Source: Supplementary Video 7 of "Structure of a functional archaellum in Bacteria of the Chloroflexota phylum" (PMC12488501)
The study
The authors search Chloroflexota genomes for genes of cell-surface filament and motility systems, and examine L. aerophila, a thermophilic, filamentous bacterium previously described as nonmotile, by light and electron microscopy.

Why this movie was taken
It is one of seven time-lapse videos of live cells. Cells taken from a semi-solid (0.5%) agar plate were put in filtered marine broth, shaken at 55 °C for 90 min, diluted in prewarmed broth and imaged in a glass-bottomed dish on an inverted phase-contrast microscope (100x oil objective) preheated to 55 °C. No mutant or drug treatment is mentioned, and there is no fluorescent marker; cells look dark with bright halos. Single panel. Thin coloured lines in some frames are probably tracks from automated cell tracking (TrackMate); their colour code is not given. Tracking used a frame interval of 0.051 s; videos were exported at 30 frames per second. No clock is printed. Scale bar 10 µm.

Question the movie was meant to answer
Do the cells move under these conditions, and if so, in what way?

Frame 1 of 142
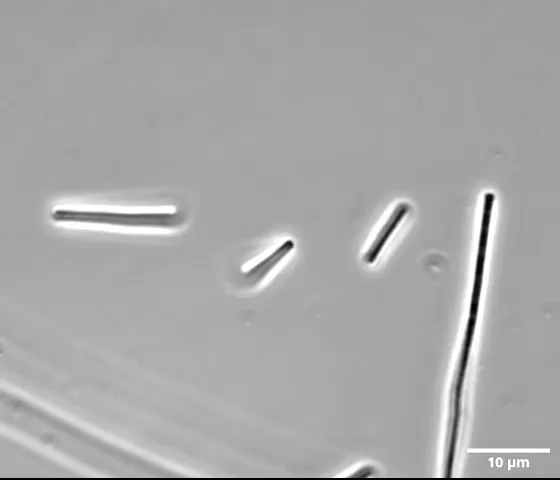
Litorilinea aerophila is a thermophilic bacterium whose cells join end to end into multicellular filaments. Here short rods of about 7–16 µm, perhaps single cells or short chains, share the broth with a filament more than 30 µm long that runs out of view. The species was described as nonmotile, and the experiment tests that in cells kept warm at 55 °C, where metabolism should be able to power any motor.

Bacteria in general can swim with rotary filaments, twitch by retracting type IV pili, or glide along a surface, as the related Chloroflexus does. Each leaves a different signature: swimming carries a cell freely through liquid, whereas twitching and gliding need surface contact. A rod this long diffuses only slowly, so sustained, directed travel within seconds would argue against Brownian motion, and different headings among neighbours would argue against flow. Phase contrast would probably not resolve a thin surface filament, so the machinery must be inferred from movement.

For now the cells are intact and well separated. Two short rods are sharp at one pole and blurred at the other, so they tilt through the focal plane and probably do not lie flat on the glass. The long filament is mostly in focus and slightly bent. A single frame cannot show whether any cell is moving.

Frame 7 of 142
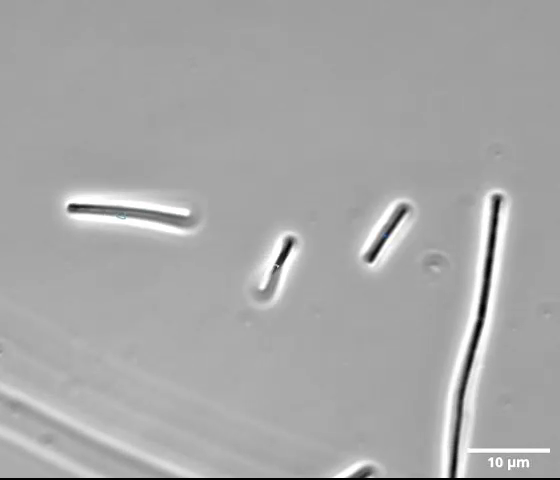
At least one L. aerophila cell appears to move under its own power. In about 0.3 s the long rod advances roughly 1.8 µm along its own axis, or about 6 µm/s, and its heading rocks slightly as it goes. That rate is very fast for twitching or for gliding of the Chloroflexus type, so rotary swimming is the better guess, with the rocking probably the body countering a turning filament too thin to see. So short a run does not settle it.

The upright short rod near its centre makes no headway. Its focused pole stays within about half a micrometre while the blurred pole swings back and forth, ending about 25° steeper. It is probably stuck to the glass by one pole, turned by a motor or just jostled.

The next rod and the particle beside it stay put, so stage drift is excluded, though flow above the glass is not. The long filament's free end shifts sideways about 1 µm and its bend sharpens, without advancing.

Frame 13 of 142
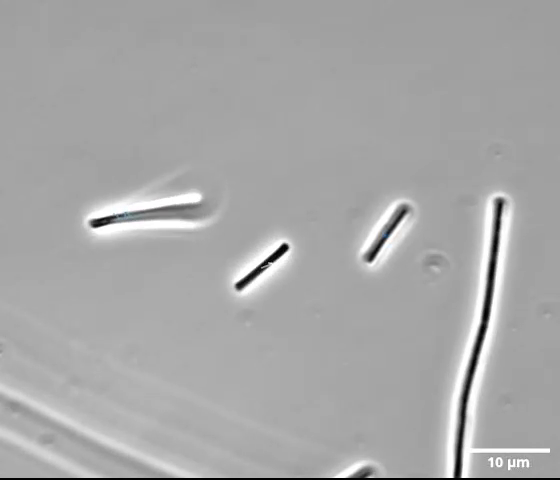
Both restless L. aerophila rods are now turning in three dimensions, probably driven by a motor, since thermal jostling should turn rods this size by only several degrees in 0.3 s. The short rod swings about 35° and then partly back, while its blurred pole comes into focus until the whole body lies nearly flat. Its other pole shifts by more than 1 µm, which weakens my earlier idea that it was pinned there.

The long rod shifts about 2 µm along its length, mostly early in the interval, then stalls as its blurred end tips farther from focus and it turns about 14°. The faint line beside it is probably a defocus fringe, not a resolved flagellum.

The two midpoints move in opposite directions, although tilting adds to this, so uniform flow is a poor explanation. The third rod stays fixed and the filament barely shifts. Active rotation fits swimming machinery on cells held or hindered near the glass, but a sustained run is still missing.

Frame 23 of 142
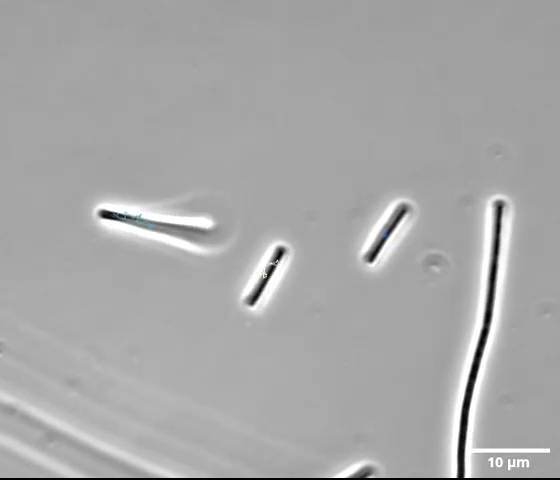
The two restless *L. aerophila* rods keep turning but make little net headway over about 0.5 s, as expected if motors work on cells hindered near the glass, or if something jostles them strongly. The long rod reverses its tilt early, swinging roughly 15° within about 0.1 s, then rocks back and forth by 5–10°. For a rod this long, thermal rotation in that time should be only about 2°, so this swing is the strongest hint of active torque so far, although the comparison depends on the frames really being 0.05 s apart. Its focused pole ends less than 2 µm away, and the blurred pole stays out of focus.

The short rod steepens by about 20° in the opposite sense, with a partial reversal midway. One pole shifts under 1 µm while the other sweeps about 2.5 µm, briefly defocusing, so a loose attachment at one pole is plausible again.

The opposite turns argue against uniform flow; the third rod, probably stuck to the glass, excludes only stage drift. Irregular rocking could mean changing motor output or repeated surface contact; neither the motor nor its filament is visible.

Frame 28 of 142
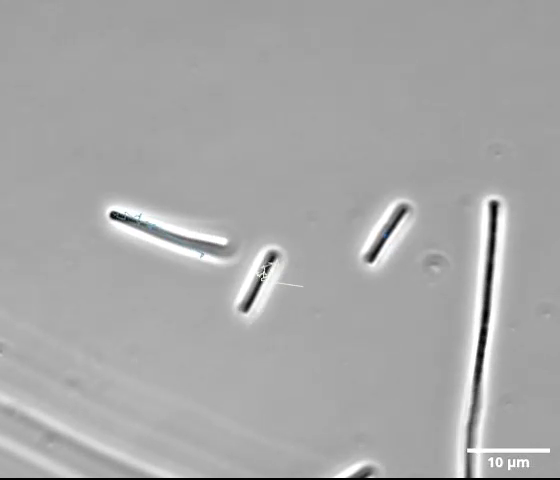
The short and long *L. aerophila* rods still turn abruptly rather than travel far. The short rod swings about 12° one way within one 0.05 s step, creeps slightly further, then snaps back about 15–17° in another single step. Thermal turning of such a rod should be only about 3° per step, so this fits motor torque if the frame interval is right. First one pole sweeps, later mainly the other, while its centre shifts about 1 µm; a fixed tether at one pole, which I revived last time, now looks unlikely. The long straight track segment beside it matches no movement it has made so far.

The long rod turns about 10° in the first step and later turns partly back. It moves about 2 µm toward its blurred pole in two jumps of nearly 1 µm, in the first and the last step, and hardly moves between them as that pole comes closer to focus. A motor that starts and stops, surface contact or irregular jostling could produce this.

The third rod stays fixed. The long filament straightens without advancing as its lower part leaves focus; passive flexing or uncoordinated forces from its cells could explain that.

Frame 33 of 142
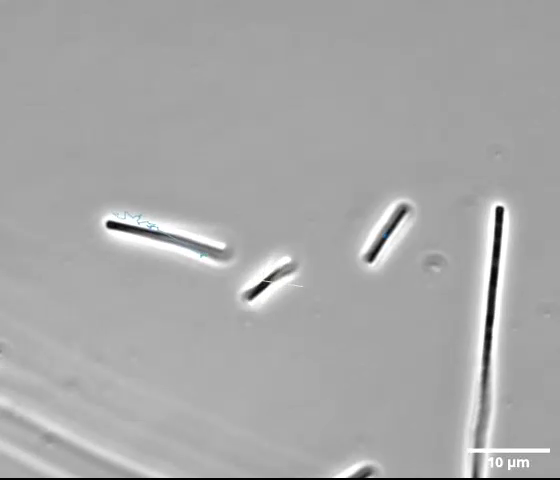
The short *L. aerophila* rod makes another active turn, this time in one direction and out of the focal plane. It barely turns for about 0.1 s, then swings roughly 25° within about 0.15 s, fastest at the start. Thermal rotation over that time should be only about 6°. Both poles move, the upper one nearly 3 µm and the lower about 1.4 µm, so the body pivots without a fixed tether. The upper pole then blurs and the body looks shorter, as expected if the rod tips up. A switch in motor output or release from the glass could explain this pause and burst.

The long rod still makes no headway. Its focused pole shifts about 1 µm sideways while its body straightens and more of it comes into focus; changing tilt could explain much of this apparent bending.

The long filament shifts sideways and back by under 1 µm, mostly late, too little to show propulsion. The third rod remains stationary, probably attached or inactive.

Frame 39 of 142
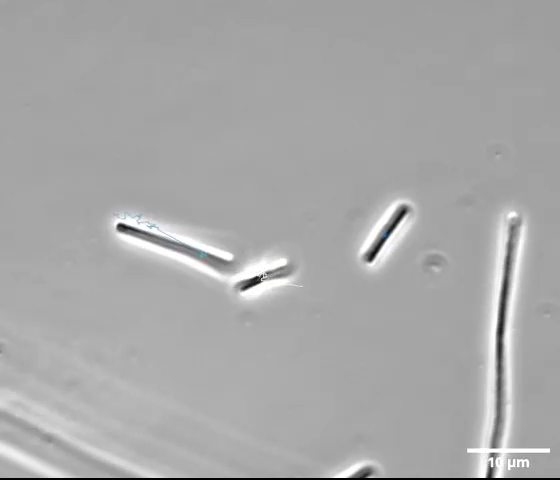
The long *L. aerophila* filament now moves as a whole, so the earlier impression that it only flexed passively needs revising. Its lower part shifts sideways first, and the free end follows mainly in two jumps during the second half, each ending about 1.6–1.9 µm from its start. Thermal motion should move so long a filament only a few tenths of a micrometre in 0.3 s. As the free end blurs and retreats about 1 µm, lower cells sharpen, so the filament also tilts. Motors on some of its cells, or pushing from its hidden part, could explain this; local flow remains possible.

The short rod holds its angle for about 0.15 s, then swings 15–20° in one 0.05 s step and stays there, repeating its pause-and-burst pattern. The long rod rocks by about 5–7° and backs up about 1.3 µm, roughly halving the gap between their nearest poles, so crowding may now affect both. The third rod remains fixed, excluding stage drift.

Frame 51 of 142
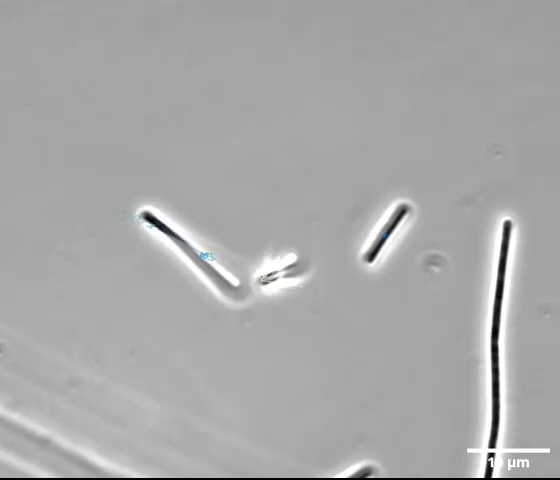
The restless *L. aerophila* rods still turn, perhaps under motor torque, and the long rod now also makes some headway. Over about 0.6 s its midpoint shifts roughly 2 µm, close to its long axis and with the blurred pole leading. This continues its earlier movement toward that pole, so "no net headway" no longer fits. Its heading ends about 20° different, but not by a steady turn: an early swing of about 15° within 0.1 s is mostly undone in the next step, and about 10° more comes within 0.1 s late on. Thermal motion should turn it only about 2° in 0.1 s.

The short rod pauses, swings about 20–25° within 0.1 s to lie flat and sharp, then tips out of the plane again. It ends by swinging back about 40° in one step, but its steep tilt exaggerates this last turn. Its midpoint drifts about 1.5 µm the same way as the long rod, whose leading pole came very close beforehand, so pushing or hydrodynamic coupling may contribute.

The filament levels into focus but moves less than 1 µm, weakening the case for its own propulsion; a bend of about 5° shows some 15 µm from its free end. The third rod stays fixed.

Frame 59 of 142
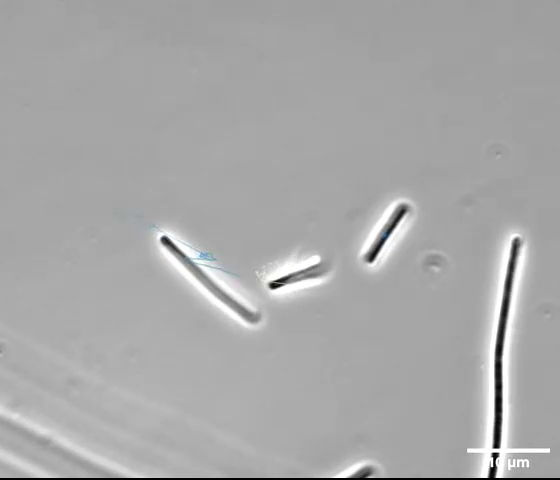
The long *L. aerophila* rod now makes its largest displacement so far, either as a swimming run or as a chance string of large steps in the same direction. Both poles shift about 4 µm together, so tilting alone cannot explain it. The rod lingers for about 0.15 s, then covers almost all this distance in the next 0.25 s, unevenly: four steps of 0.4–0.8 µm and a final jump of 1.8 µm that makes up about half of it. The mean, roughly 15 µm/s, would be too fast for twitching or ordinary gliding if it were sustained travel, but so few irregular steps cannot show that. The same pole leads as before, somewhat off-axis, and the rod turns several degrees and back before levelling into focus.

The filament also advances. Its free end and kink slide lengthwise together by about 2 µm, against a few tenths expected thermally; the end then shifts about 1 µm sideways. Several cells may contribute thrust, or hidden cells may pull.

The short rod rocks, then drops nearer the focal plane. All three drift broadly the same way, so flow may contribute, but the filament surges before the long rod, which steady uniform flow would not produce. The third rod remains fixed.

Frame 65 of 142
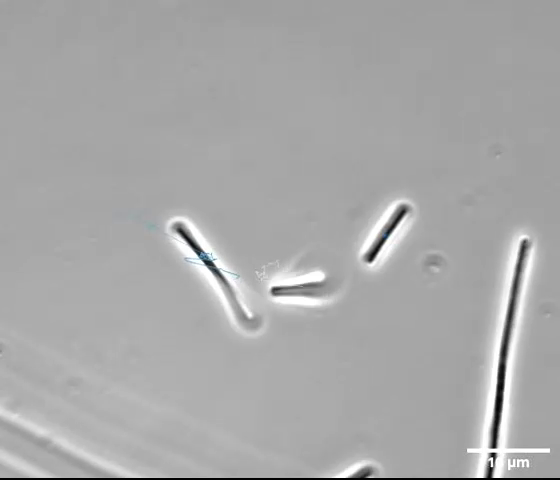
The long *L. aerophila* rod stops advancing, drops back about 1 µm and turns. A swimmer reorienting between runs would do this, but undirected jostling would look the same over so short a time. It turns about 13° within 0.1 s, against 2° or so expected thermally, then roughly holds that heading. The pole that trailed sweeps nearly 3 µm, while the pole that led shifts under 1 µm and sinks out of focus. A change in motor output could do this; so could the leading pole catching on the glass. The bent look of that end may partly reflect tilt.

The short rod keeps rocking without travelling, with jumps of roughly 8–15° in single 0.05 s steps, exaggerated by its steep tilt. Its sharper pole stays within about 1 µm, so it again behaves as if loosely held there.

The filament stops advancing, then straightens late as its free end swings about 1 µm sideways. Long rod and filament both lose their earlier drift while turning at different times, weakening steady flow further. The third rod remains fixed.

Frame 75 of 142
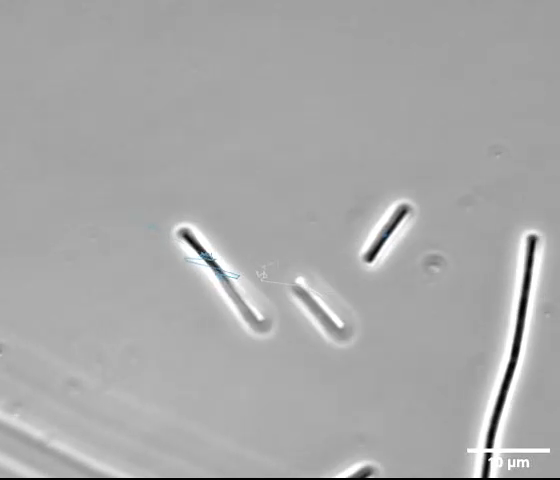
The short *L. aerophila* rod now breaks away and travels, perhaps driven by its own motor, so my last suggestion that its sharp pole was loosely held no longer fits. Over about 0.5 s it turns 50–60°, with one brief reversal, and both poles shift, by roughly 3 and 6 µm. Its midpoint mostly pivots for about 0.25 s, then jumps more than 2 µm within about 0.1 s. As the sharp pole also blurs, the body looks longer, as expected if the rod levels while leaving the focal plane as a whole. Moving in depth shows the cell is free in the liquid, so surface-bound twitching or gliding does not explain it; release from the glass may have started the move.

The long rod rocks by about 5° with little net travel, so its earlier advance has not resumed. The filament straightens, then kinks by about 8° some 15 µm from its free end, bending the opposite way from before, and the kink persists. Uneven thrust or pushing from its hidden part, bending a flexible junction between cells, could explain this. The third rod remains fixed.

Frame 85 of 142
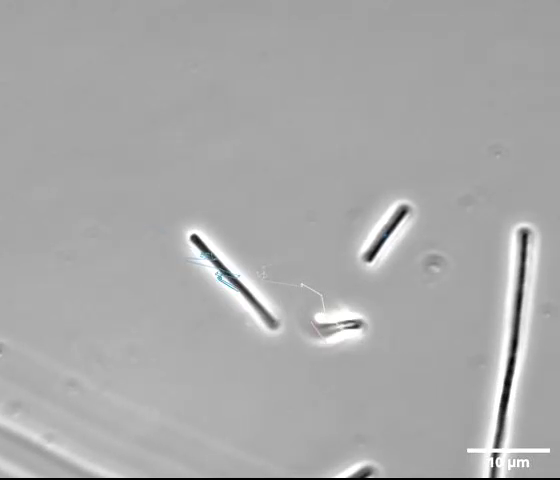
The short *L. aerophila* rod reorients in three dimensions, as a freely suspended swimmer with changing motor output might. It turns about 20° one way, snaps back about 20° within one 0.05 s step, then swings some 35° further in about 0.1 s, far above the few degrees expected thermally. Its midpoint shifts about 2.5–3 µm, mostly in the first half. One pole then comes sharply into focus, and the body finally looks shorter as its other end blurs, so it probably tips steeply. This mobility in depth again favours swimming over twitching or gliding.

The long rod hovers, then starts a short surge late, with both poles advancing over 1 µm within about 0.1 s as the body comes sharply into focus. The pole that led before leads again, obliquely.

The filament's kink largely relaxes, so it was a transient flexure. Its free end moves opposite to the rods, which uniform flow would not explain. The third rod stays fixed.

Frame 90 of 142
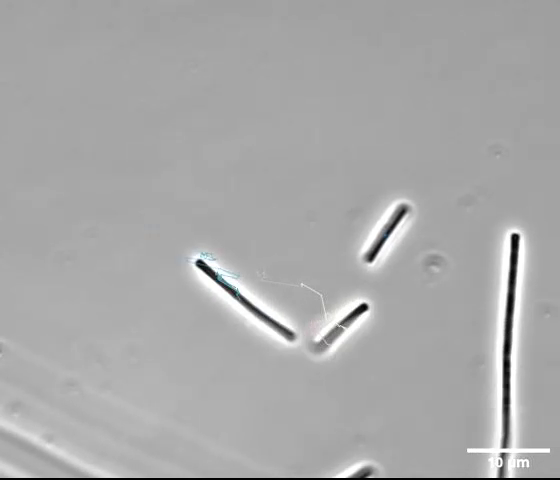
The short *L. aerophila* rod shows its largest single turn yet while standing steeply in the liquid. It pauses, swings about 45° in outline within one 0.05 s step, then holds for about 0.1 s. It finally turns partly back as its body lengthens in view, so it is levelling. A steep rod needs only a small tilt change to swing this far in projection, so a change in motor output is possible but not required.

The long rod moves on toward that neighbour. Both poles shift about 2.5–3 µm over 0.25 s, chiefly in two jumps of about 1 µm, in the first and last steps, with little movement between; it also turns some 7° in one step. The gap between them narrows to roughly 3 µm, so hydrodynamic coupling is possible, but the short rod's swing came first. The long rod ends curved while in focus throughout, so this bend is real flexure.

The filament's hidden-side portion swings about 9° while its free part barely turns, and a slight bend of opposite sense reappears about 15 µm from the tip. Recurrence there supports a flexible cell junction. The third rod stays fixed.

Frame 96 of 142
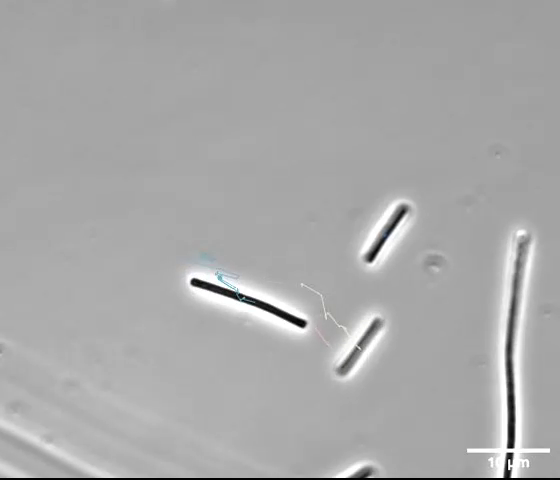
The long *L. aerophila* rod stops advancing and pivots, which a swimmer reorienting would do, though jostling without thrust could do the same. It swings about 20° over 0.2 s, fastest midway, against roughly 3° expected thermally, then stops. Its poles sweep over 2 µm in opposite directions while its midpoint shifts only about 0.6 µm, so it pivots freely; a pole caught on the glass would not turn it this way. Staying sharp throughout, it straightens and then bends slightly the other way, as a flexible chain under changing load might.

The short rod turns about 17°, levels and leaves the focal plane as a whole. Its midpoint moves about 3.5 µm, almost broadside, roughly doubling the gap to the long rod. Simple axial thrust would not do this; off-axis thrust, movement in depth, local flow or random jostling could.

From about midway, the filament's free part blurs beyond the junction 15 µm from its tip, while the cells below stay sharp and the kink there deepens to about 6–8°. This strengthens the case for a flexible junction. The third rod stays fixed.

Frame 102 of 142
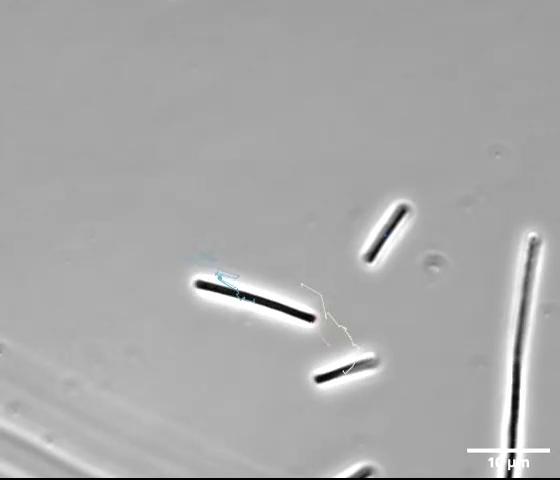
The short *L. aerophila* rod now makes its most swimming-like move so far, travelling along its own axis while steering. Its midpoint covers about 3.5 µm within 0.2 s in four successive steps of about 1 µm, then nearly stops. Sustained, that rate would be too fast for ordinary twitching or gliding. Unlike the preceding broadside shift, the path follows the body axis as the rod turns, with the pole that comes into focus leading, as axial thrust would require; but four steps are few, and chance could still line them up. The rod turns about 30–35° in total, with about 19° and 12° in two separate single steps. The trailing pole ends blurred, so the rod is tilted.

The long rod advances about 1.5 µm over 0.1 s, then backs up by about half of that, while turning 4° one way and 8° back. A gap of at least 5 µm makes direct collision unlikely; motor reversal, jostling or coupling through the fluid could explain the return.

The filament's kink partly straightens as its free end swings about 1.4 µm sideways, again fitting a flexible junction. The third rod stays fixed.

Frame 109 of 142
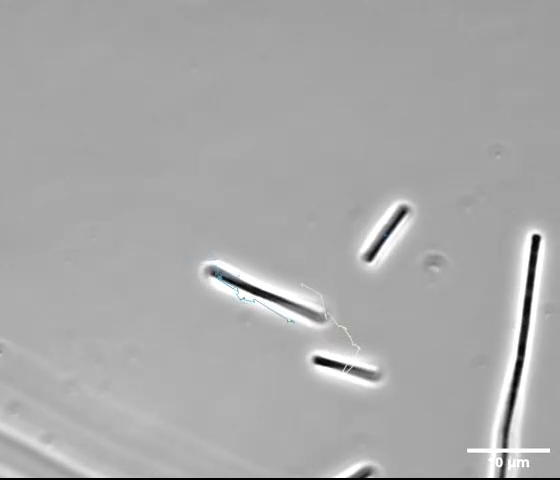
The short *L. aerophila* rod stops travelling and pivots near its middle, as a swimmer reorienting might. It turns about 33° in one direction over roughly 0.25 s, fastest over the first two steps at about 9–10° each, then stops. Thermal motion should give only about 7° in that time. Its poles sweep roughly 2–2.6 µm in opposite directions while its midpoint stays within about 1 µm, so neither pole is tethered. Its tilt largely persists, so this is real turning. Several steps in the same sense would fit a sustained torque, although a chance series of turns can also look smooth.

The long rod turns about 5° the same way and shifts about 1 µm, mostly in the first step, then nearly stalls as its nearer pole defocuses. With a gap of at least 4 µm, fluid coupling or local shear may contribute, but contact is unlikely.

The filament's free part sharpens while its hidden-side portion later swings about 6°, bending again some 13–15 µm from the tip, consistent with a flexible region. The third rod stays fixed.

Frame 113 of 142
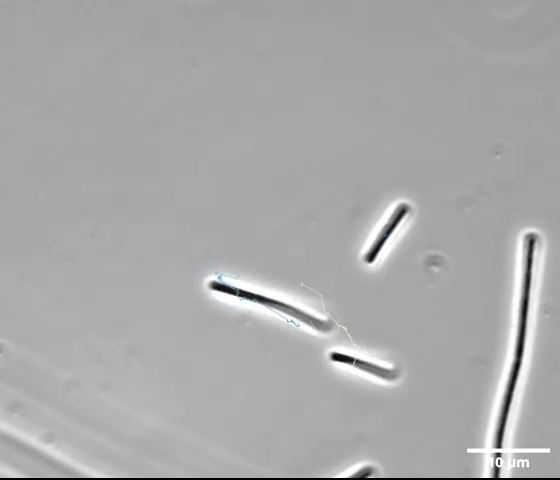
The short *L. aerophila* rod moves off again, now obliquely and with its other pole ahead. Its midpoint advances about 2 µm in 0.2 s, every step going broadly the same way but roughly 30° off the body axis. The blurred pole now leads, whereas the focused pole led the previous advance and tilt persisted in between. A reversed motor or thrust from the other end would do this, but so oblique a path does not demand axial thrust, and flow or undirected jostling would also reverse which pole leads. In the first step the body swings about 10°, then turns most of the way back while still advancing.

The long rod jumps about 1.5 µm obliquely in a single step, otherwise barely travelling. Its far pole then sharpens and the body bends in the last step; tilt may exaggerate the curve.

The filament's kink about 15 µm from its tip deepens by a few degrees to 6–7° as its free end blurs, again fitting a flexible junction. It drifts under 1 µm opposite to the short rod's move, so uniform flow cannot explain both. The third rod stays fixed.

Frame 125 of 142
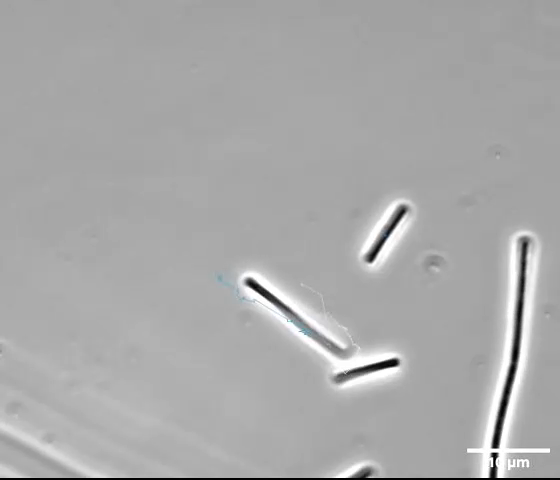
The short *L. aerophila* rod stays close to the long rod, shuttling and turning, perhaps under changing motor output plus hydrodynamic coupling. It backs up almost 2 µm toward its neighbour over about 0.3 s, then recovers that distance within 0.2 s. Meanwhile it swings about 19° one way within 0.1 s, 12° back, then about 20° in the first direction over the last 0.2 s. Its poles exchange focus, so its tilt also reverses. Such back-and-forth movement gives no sign of a sustained run.

The long rod turns about 14° in the first 0.1 s, against 2–3° expected thermally, and before the closest approach. It advances in jerks, more than 3 µm net, mostly in the last 0.2 s, with the same pole leading as before. The rods come within about 1 µm and their halos merge, so contact is possible, but the long rod's near pole is defocused and may lie at another depth.

Midway both rods and the filament briefly shift the same way, so local flow may contribute. At the end the filament moves opposite to the rods, its kink persisting. The third rod stays fixed.

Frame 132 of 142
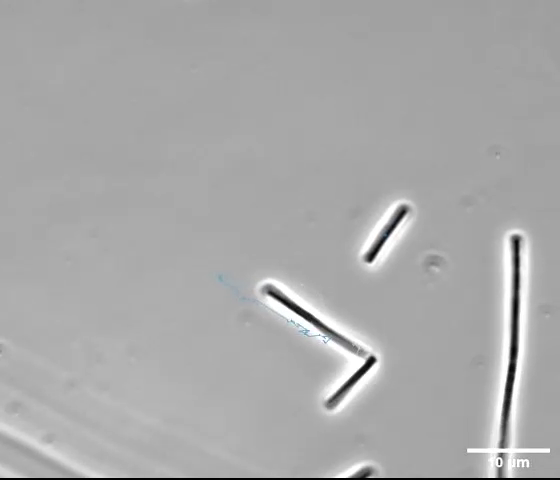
The short *L. aerophila* rod keeps pivoting under what is probably motor torque, and now its pole meets the long rod's pole. It first turns about 10° against its previous direction within 0.1 s, then reverses and swings about 40° over 0.25 s, fastest in the last step, against roughly 7° expected thermally. Its poles sweep opposite ways, so neither is tethered. The reversal starts while a clear gap separates the rods, so contact did not cause it, though fluid coupling may contribute.

The long rod swings about 9° in a single step, advances over 2 µm, mostly in the first 0.2 s, then turns most of the way back, bringing its far pole to its neighbour. That pole remains blurred beside a sharp one, so they may overlap at different depths without touching. These cells were separate before, so the L shape is an encounter, not a hinged chain.

The filament rotates about 4° as a whole, mostly late, its ends moving oppositely and its kink preserved; uniform flow cannot do this. The third rod stays fixed.

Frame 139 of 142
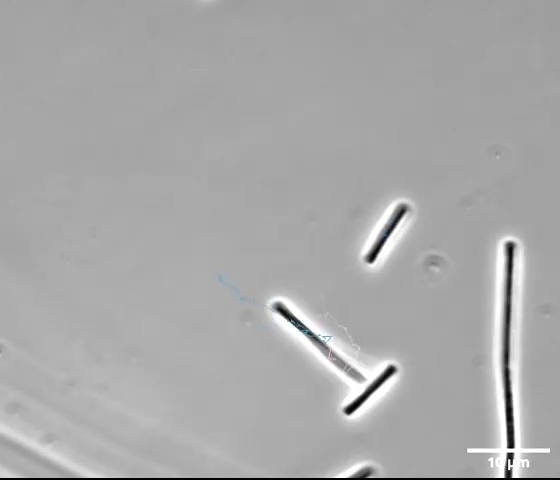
The two mobile *L. aerophila* rods keep reorienting under what is probably motor torque, but now as a close pair. The short rod swings about 16° one way in one step, then about 34° back over 0.25 s, slowing as it goes. In the last step it snaps back some 22° while darting about 1.5 µm along its axis, far beyond thermal motion.

The long rod turns about 17° in the sense opposite to that slower swing, and it too reverses in the last step, by about 9°. Simultaneous reversal points to hydrodynamic coupling or contact. Its pole now meets the short rod's flank rather than its pole, confirming that no junction joins them; that pole stays blurred, so contact is unproven.

The filament's bend some 15 µm from its tip reverses sense, strengthening the case for a flexible junction. It and both rods shift the same way midway, so local flow may contribute. The third rod stays fixed.

